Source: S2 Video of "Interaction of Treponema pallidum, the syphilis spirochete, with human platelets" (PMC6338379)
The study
The authors co-incubate live Treponema pallidum subsp. pallidum, the helical spirochete that causes syphilis, with platelets freshly purified from healthy human donors. They use darkfield video microscopy and flow cytometry to test whether and how the two cell types affect each other.

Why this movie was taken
It is part of the basic live description of viable treponemes in the same field as platelets. It is unstained, label-free darkfield at 1000x in a thin 4 µl sample under a cover glass: anything that scatters light is bright on black, including small particles in the plasma. Some platelets stick to the glass by themselves. In this paper inactive platelets are disks, activated ones are spheroid with pseudopods, and fully activated ones are large, very thin and spread. Single panel, one field; no treatment is stated for this movie. A white scale bar is drawn without a printed length, and no clock is shown; frame interval and total duration are not stated.

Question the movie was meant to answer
How do live treponemes behave around a platelet over time?

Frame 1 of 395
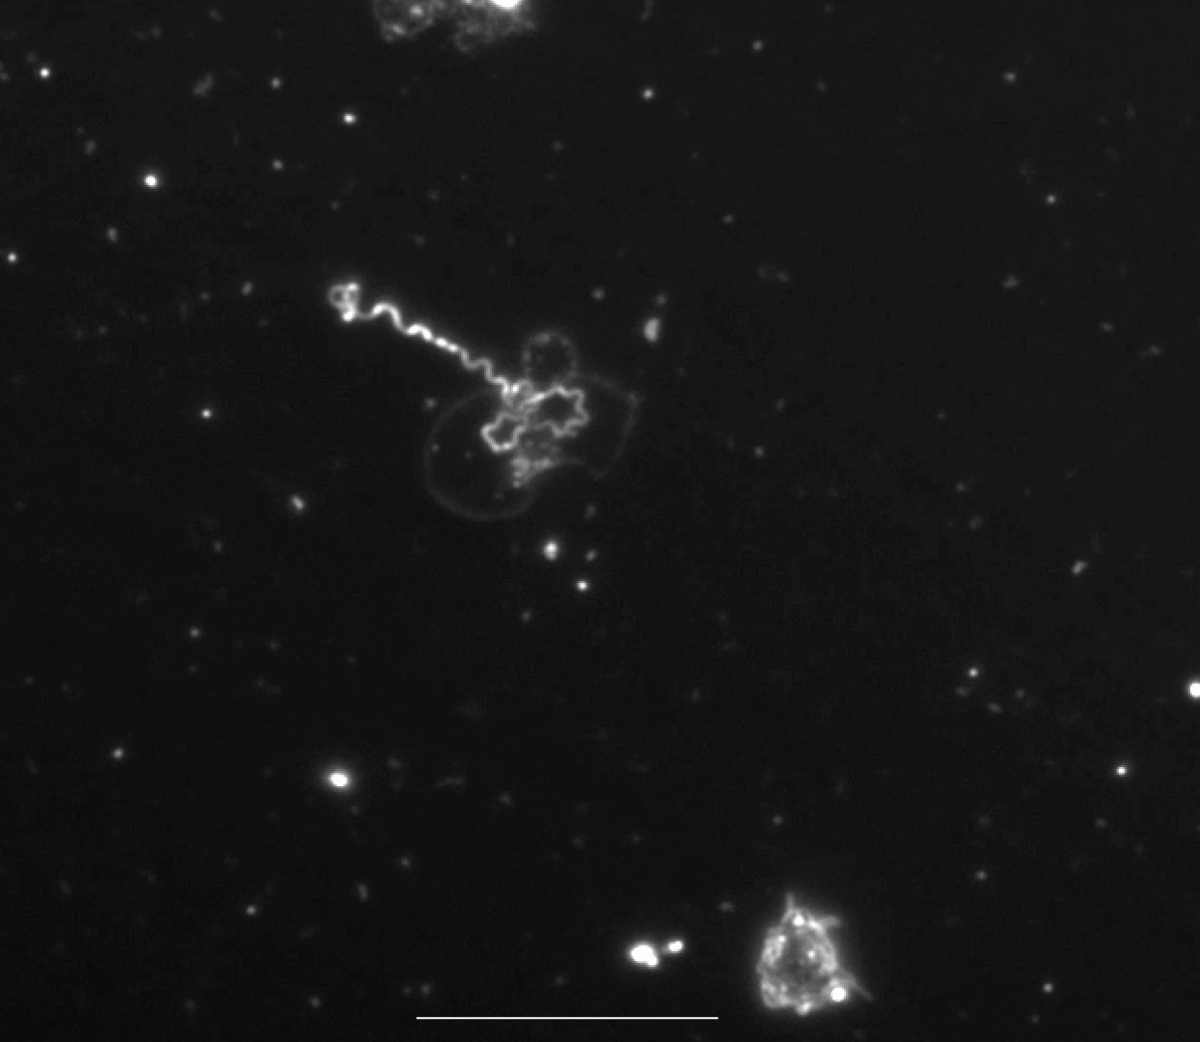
Treponemes, probably more than one, are tangled over a thin, spread platelet, and the experiment asks whether they stay with it, move across it or leave. *T. pallidum* is a very slender spirochete whose flagella lie in the periplasm, between the outer membrane and the cell cylinder. Their rotation, known from other work, sends waves along the flexible body, so it can bend, loop and move through viscous surroundings, and its outer-membrane adhesins can bind host matrix proteins such as fibronectin.

Here one wavy body reaches well beyond the platelet and ends in a small tight coil, while its other end runs into two crimped loops over the platelet's centre. The overlap hides how many cells are present.

The platelet looks fully activated: its flattened lamella scatters so little light that only a faint edge shows, around a grainy centre that probably holds remaining granules and organelles. A rounded, beaded-rimmed compartment at its margin may be a membrane bleb or another platelet. A second platelet, away from the tangle, is compact with pointed pseudopods, an earlier activation state. Glass contact alone could have activated both, so the treponemes need not be the cause. One still frame cannot show motility or prove attachment.

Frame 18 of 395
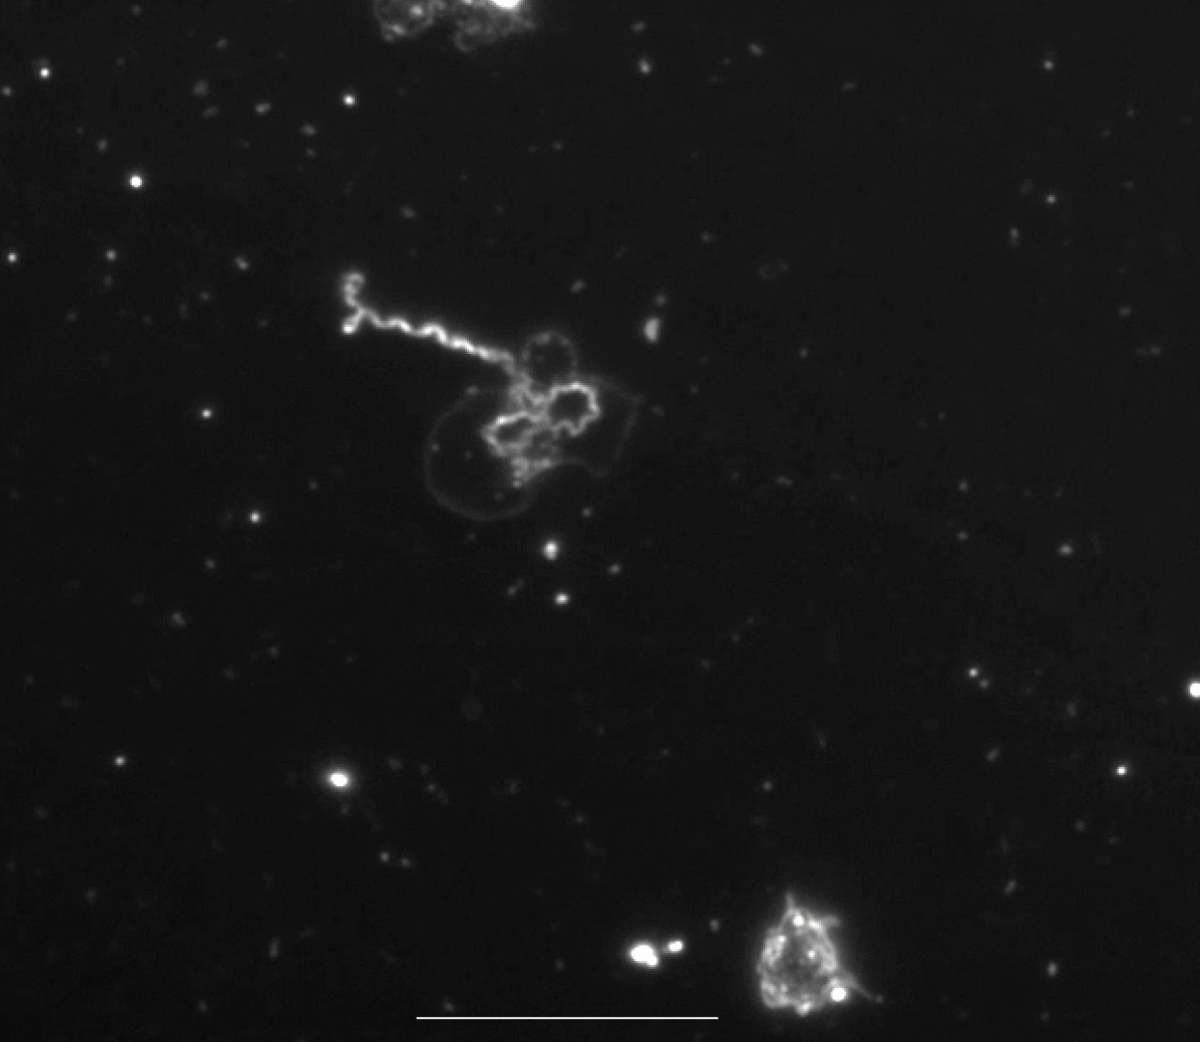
The treponeme is alive and flexing, but it is held at the platelet while its free part swings. The far end first loosens from its tight coil. The body then bends where it meets the platelet, and the whole arm pivots to a new angle, its tip now turned sharply across it in a fork. That fork could be one end folded back or the ends of two intertwined cells.

The arm's waves also change spacing and height, and both loops over the platelet's centre change shape without leaving it. Such coordinated reshaping is probably driven by periplasmic flagella; Brownian motion, which jostles the small plasma particles, would not readily explain it alone. With part of the body held, flagellar torque would bend and swing the cell rather than carry it away. The hold may be adhesin binding, but entanglement or sticking to the glass remains possible.

The platelet's lamella, grainy centre and rounded compartment keep their outline, so the pulling has not visibly deformed it, as expected if it is firmly spread on the glass.

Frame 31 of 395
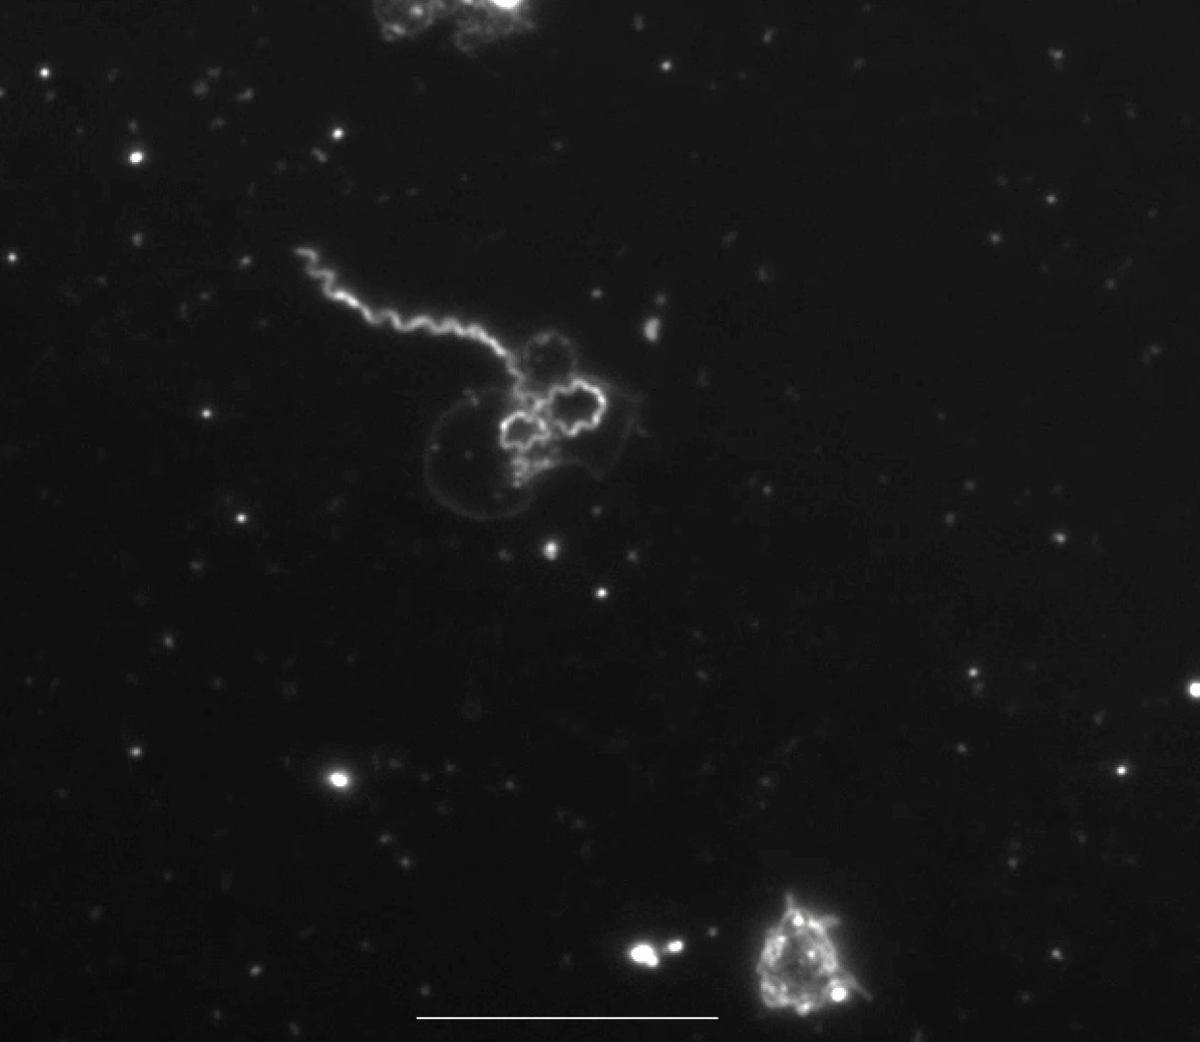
The treponeme unfolds its free end while the rest of its body stays held at the platelet. The fork at the tip first opens into one sharp bend, which then widens until the arm points outward as a single, gently curved wave. This favours one end folded back over two separate tips, though two closely aligned bodies are not excluded. The change probably combines elastic recoil of the cell cylinder with torque from the periplasmic flagella, whose rotation or reversal in other spirochetes changes the shape of the cell ends.

Over the platelet's centre, one loop draws in to a smaller, rounder ring late in the interval, as the arm finishes straightening, while its neighbour stays open. Force or slack may pass between the held and free parts, but the overlap hides whether they belong to one cell. Despite its outward reach, the treponeme has not detached. The spread platelet keeps its outline, with no visible response to this movement.

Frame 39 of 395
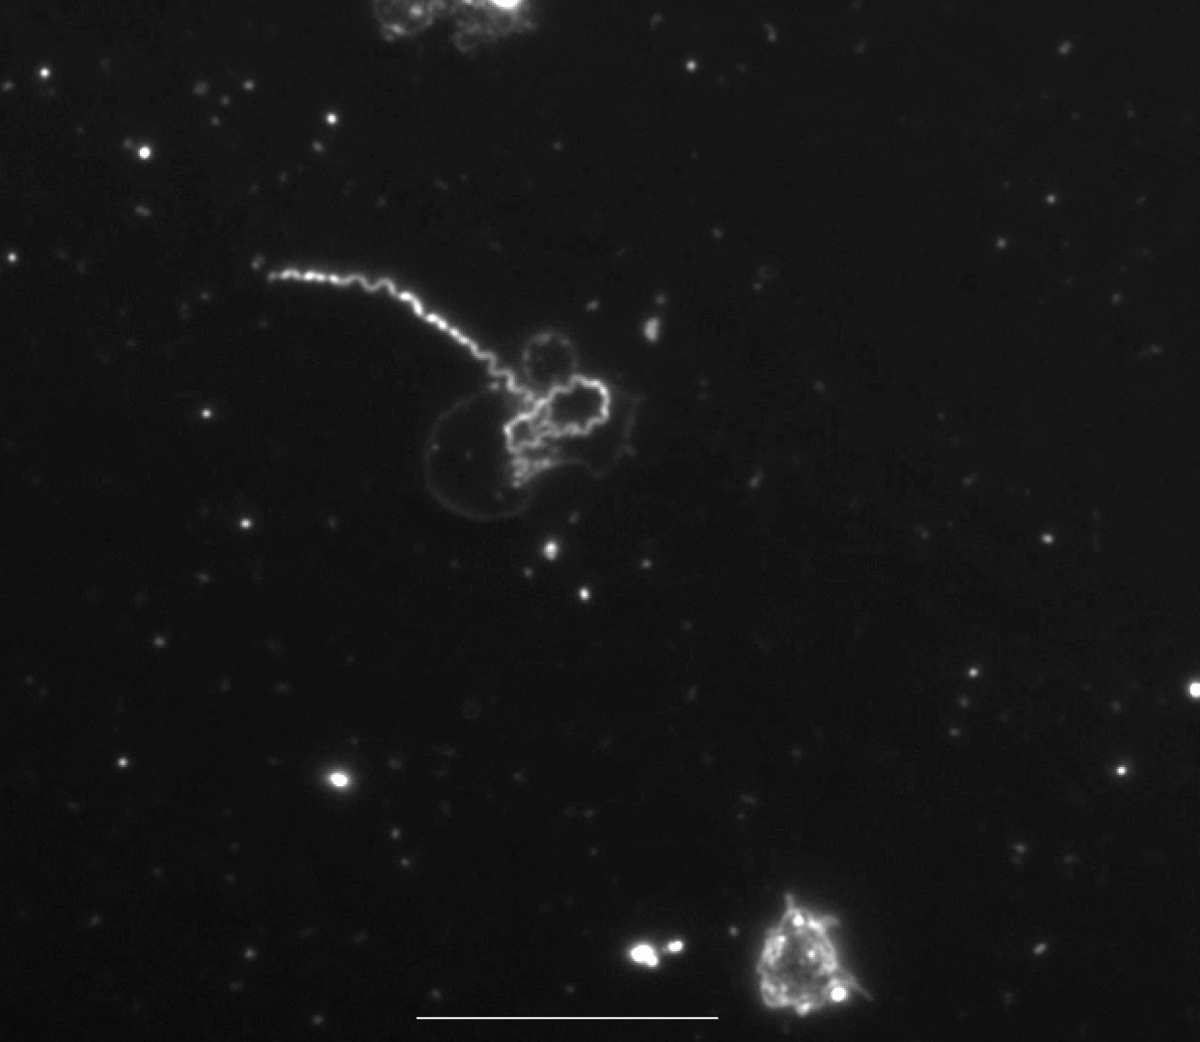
The treponeme keeps flexing while it is still held at the platelet, and its free arm swings from a shallow S into one smooth arch with the tip reaching slightly farther out. Along the arm, stretches that showed open waves turn into nearly straight, beaded lines, while a wavy stretch remains between them. *T. pallidum* is known from other work to have a largely flat-wave body, which looks wavy face-on and straight edge-on. The arm is therefore probably rolling or twisting under periplasmic flagellar torque, although a local loss of wave height would look similar.

Over the platelet's centre, the small ring loosens and lines up with its larger neighbour until both share an elongated, nearly continuous outline. Body length may be shifting between loops and arm, which would fit sliding contacts better than glue along the whole cell, but the crossings are too crowded to trace. The platelet's thin lamella and rounded compartment keep their shape, so this movement provokes no visible response.

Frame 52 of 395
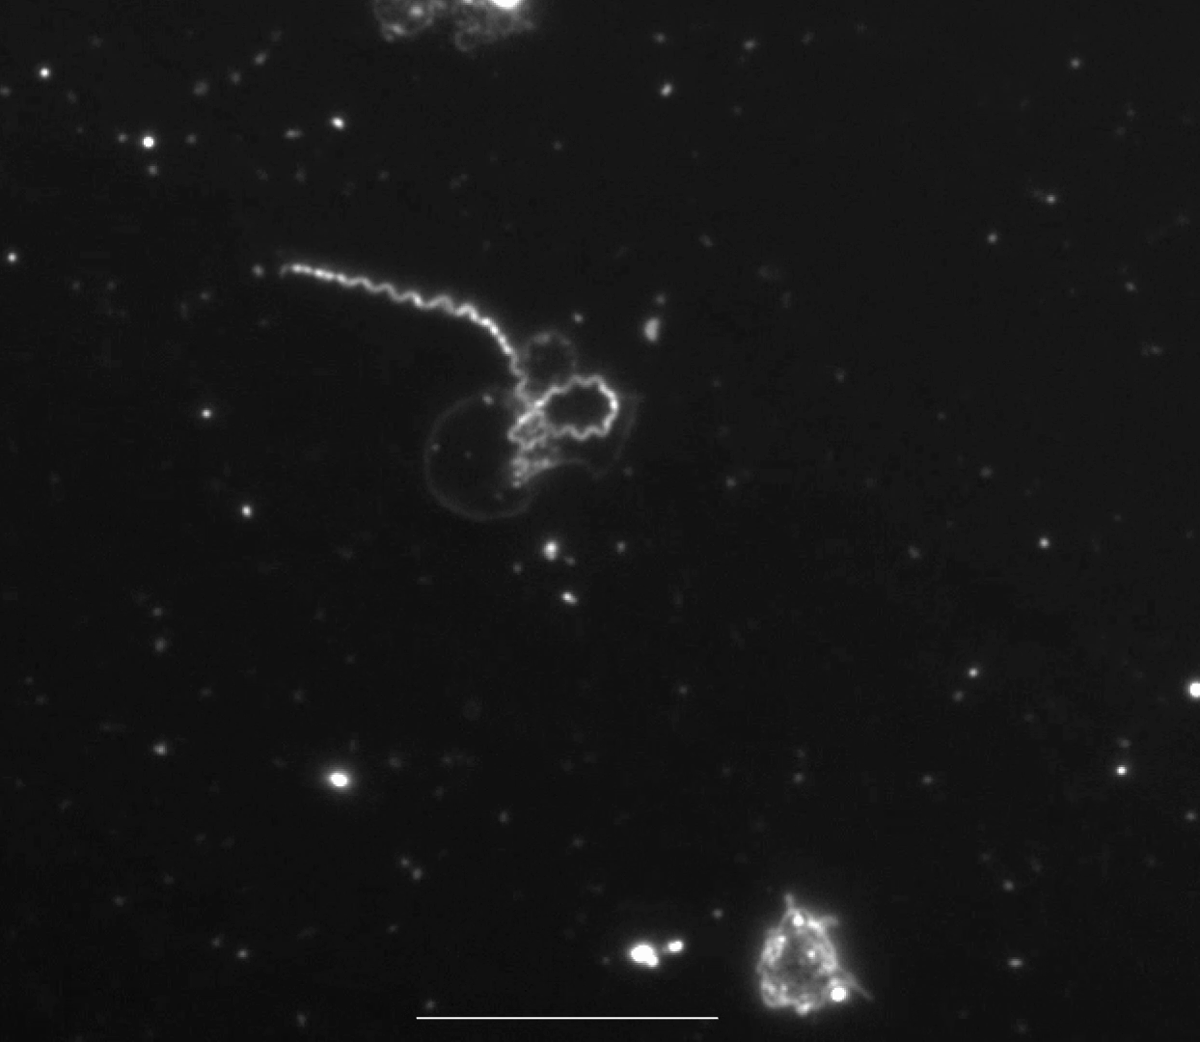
The treponeme now repeats a bending cycle while still held at the platelet, so its arm is being actively worked rather than simply relaxing outward. The broad arch sharpens into a bend close to the rounded compartment by frame 45, eases back almost to its starting shape by frame 50, then bends there again by frame 52, leaving the tip slightly drawn in.

Straight, beaded stretches and open waves also trade places along the arm and partly return. This recurrence strengthens the reading of a flat-wave body rolling under periplasmic flagellar torque: a lasting loss of wave height would not reverse this way. The frames cannot tell which way the waves travel or whether the flagella reverse.

Over the platelet's centre, the shared outline proves temporary. The larger loop widens slightly as the smaller one narrows into the crossings, so length or twist may be passing between them. The contact holds throughout, and the platelet's lamella does not visibly yield or retract.

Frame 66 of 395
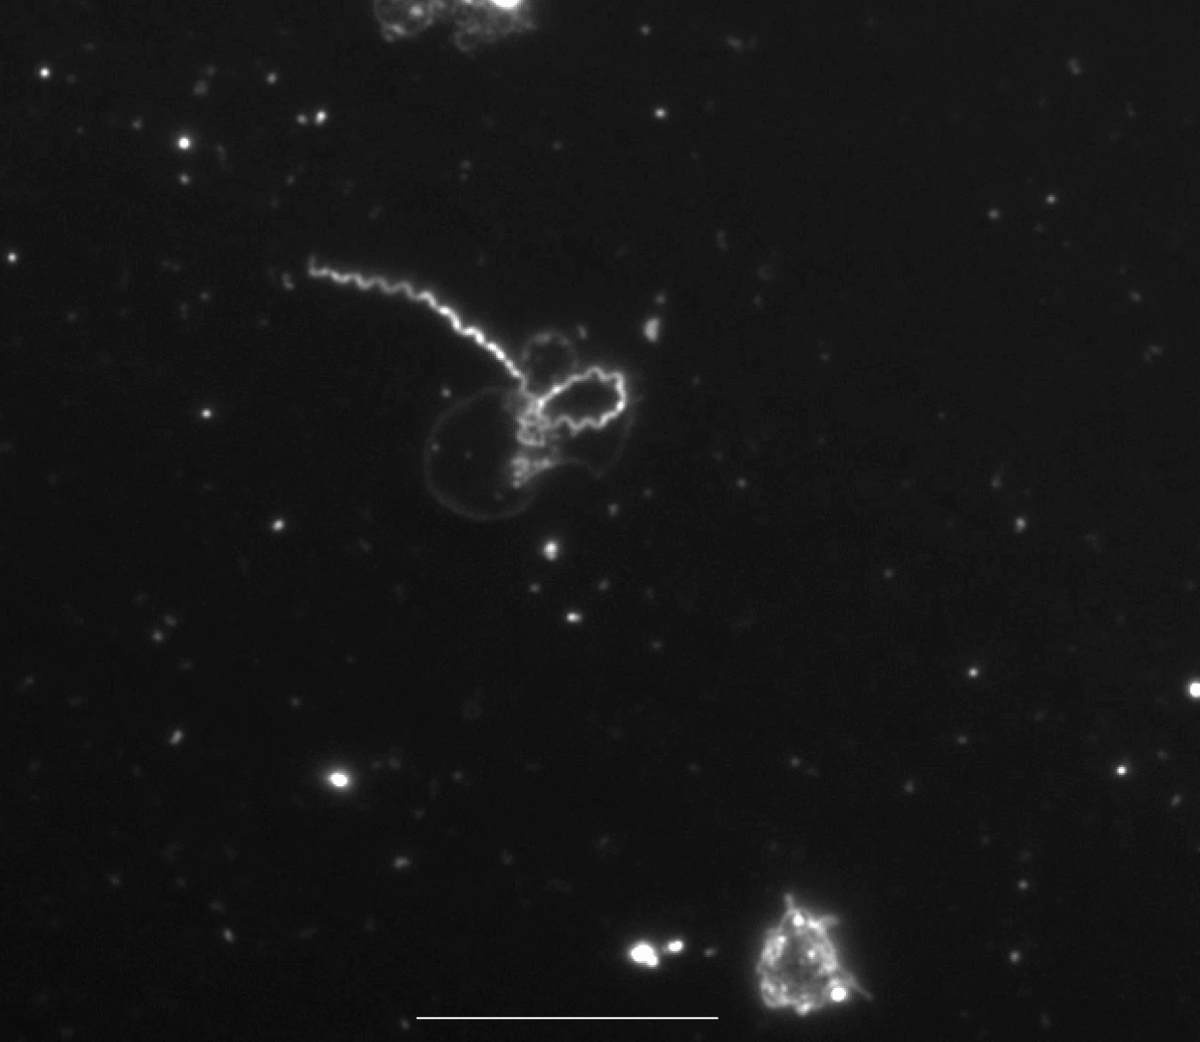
The held treponeme changes how it bends. The sharp bend beside the rounded compartment, last recorded at frame 52, has opened by frame 58 as curvature shifts to the middle of the arm, which ends as a shallow arch; between those frames the recording repeats one image, so it cannot say how long the bend lasted. The arm's outer stretch, straight and beaded before, now shows open waves, while the stretch nearest the platelet becomes beaded. This second exchange again fits a flat-wave body rolling or twisting under periplasmic flagellar torque, with the bend redistributed along a flexible cell cylinder.

By frame 66 the visible tip has drawn in toward the platelet, costing the arm about a tenth of its reach, and the larger loop has become narrower and reaches slightly farther toward the opposite side. If both belong to one cell, body length may be sliding from arm to loop. However, a faint spot stays close to the tip as it retreats, so the end may instead be tilting out of focus, or a particle may be riding with it.

The smaller loop stays compact within the crossings. The treponeme remains held, and the platelet's lamella shows no response.

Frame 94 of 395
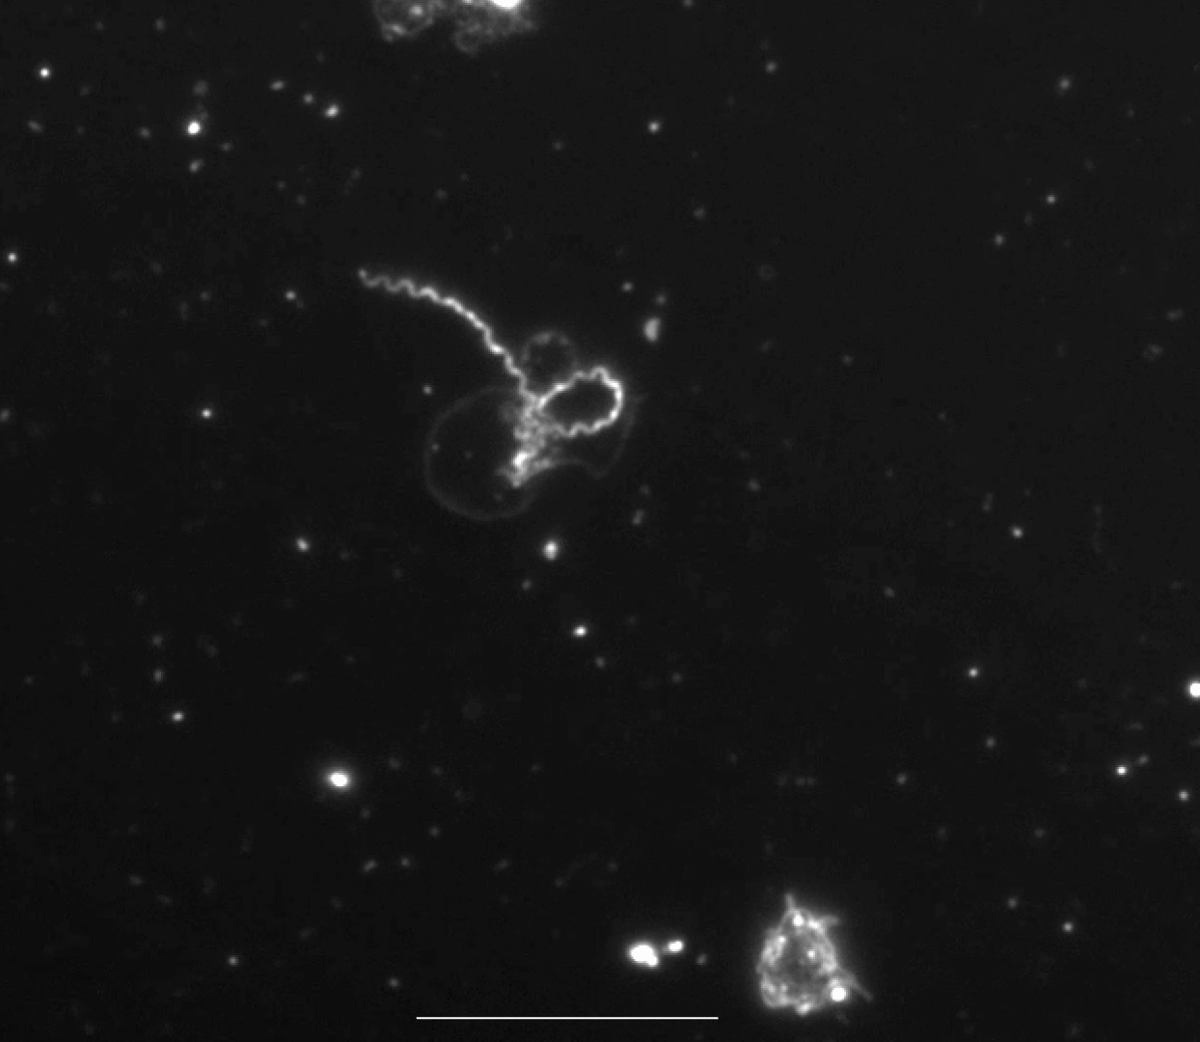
The treponeme is now probably pulling itself back over the platelet. Its free arm shortens steadily from about frame 71, losing roughly a fifth of its reach by frame 94, while the tip stays visible and wavy. A bright, elongated patch appears in the platelet's grainy centre from frame 80 and persists, and the smaller loop merges into the crossings beside it. The larger loop only becomes rounder, so the missing length may have slid through the crossings into that central tangle. Periplasmic flagellar torque acting against a gripping surface could drive such creeping, with contacts that slip or re-form. Partial tilting of the arm could also shorten it.

The faint spot noted near the tip at frame 66 stays roughly where it was as the tip retreats, so it is more likely a separate particle than the treponeme's end.

The arm bends sharply near the platelet around frame 85, then arches again by frame 94. The lamella and rounded compartment keep their outlines, so the platelet resists this movement without visible change.

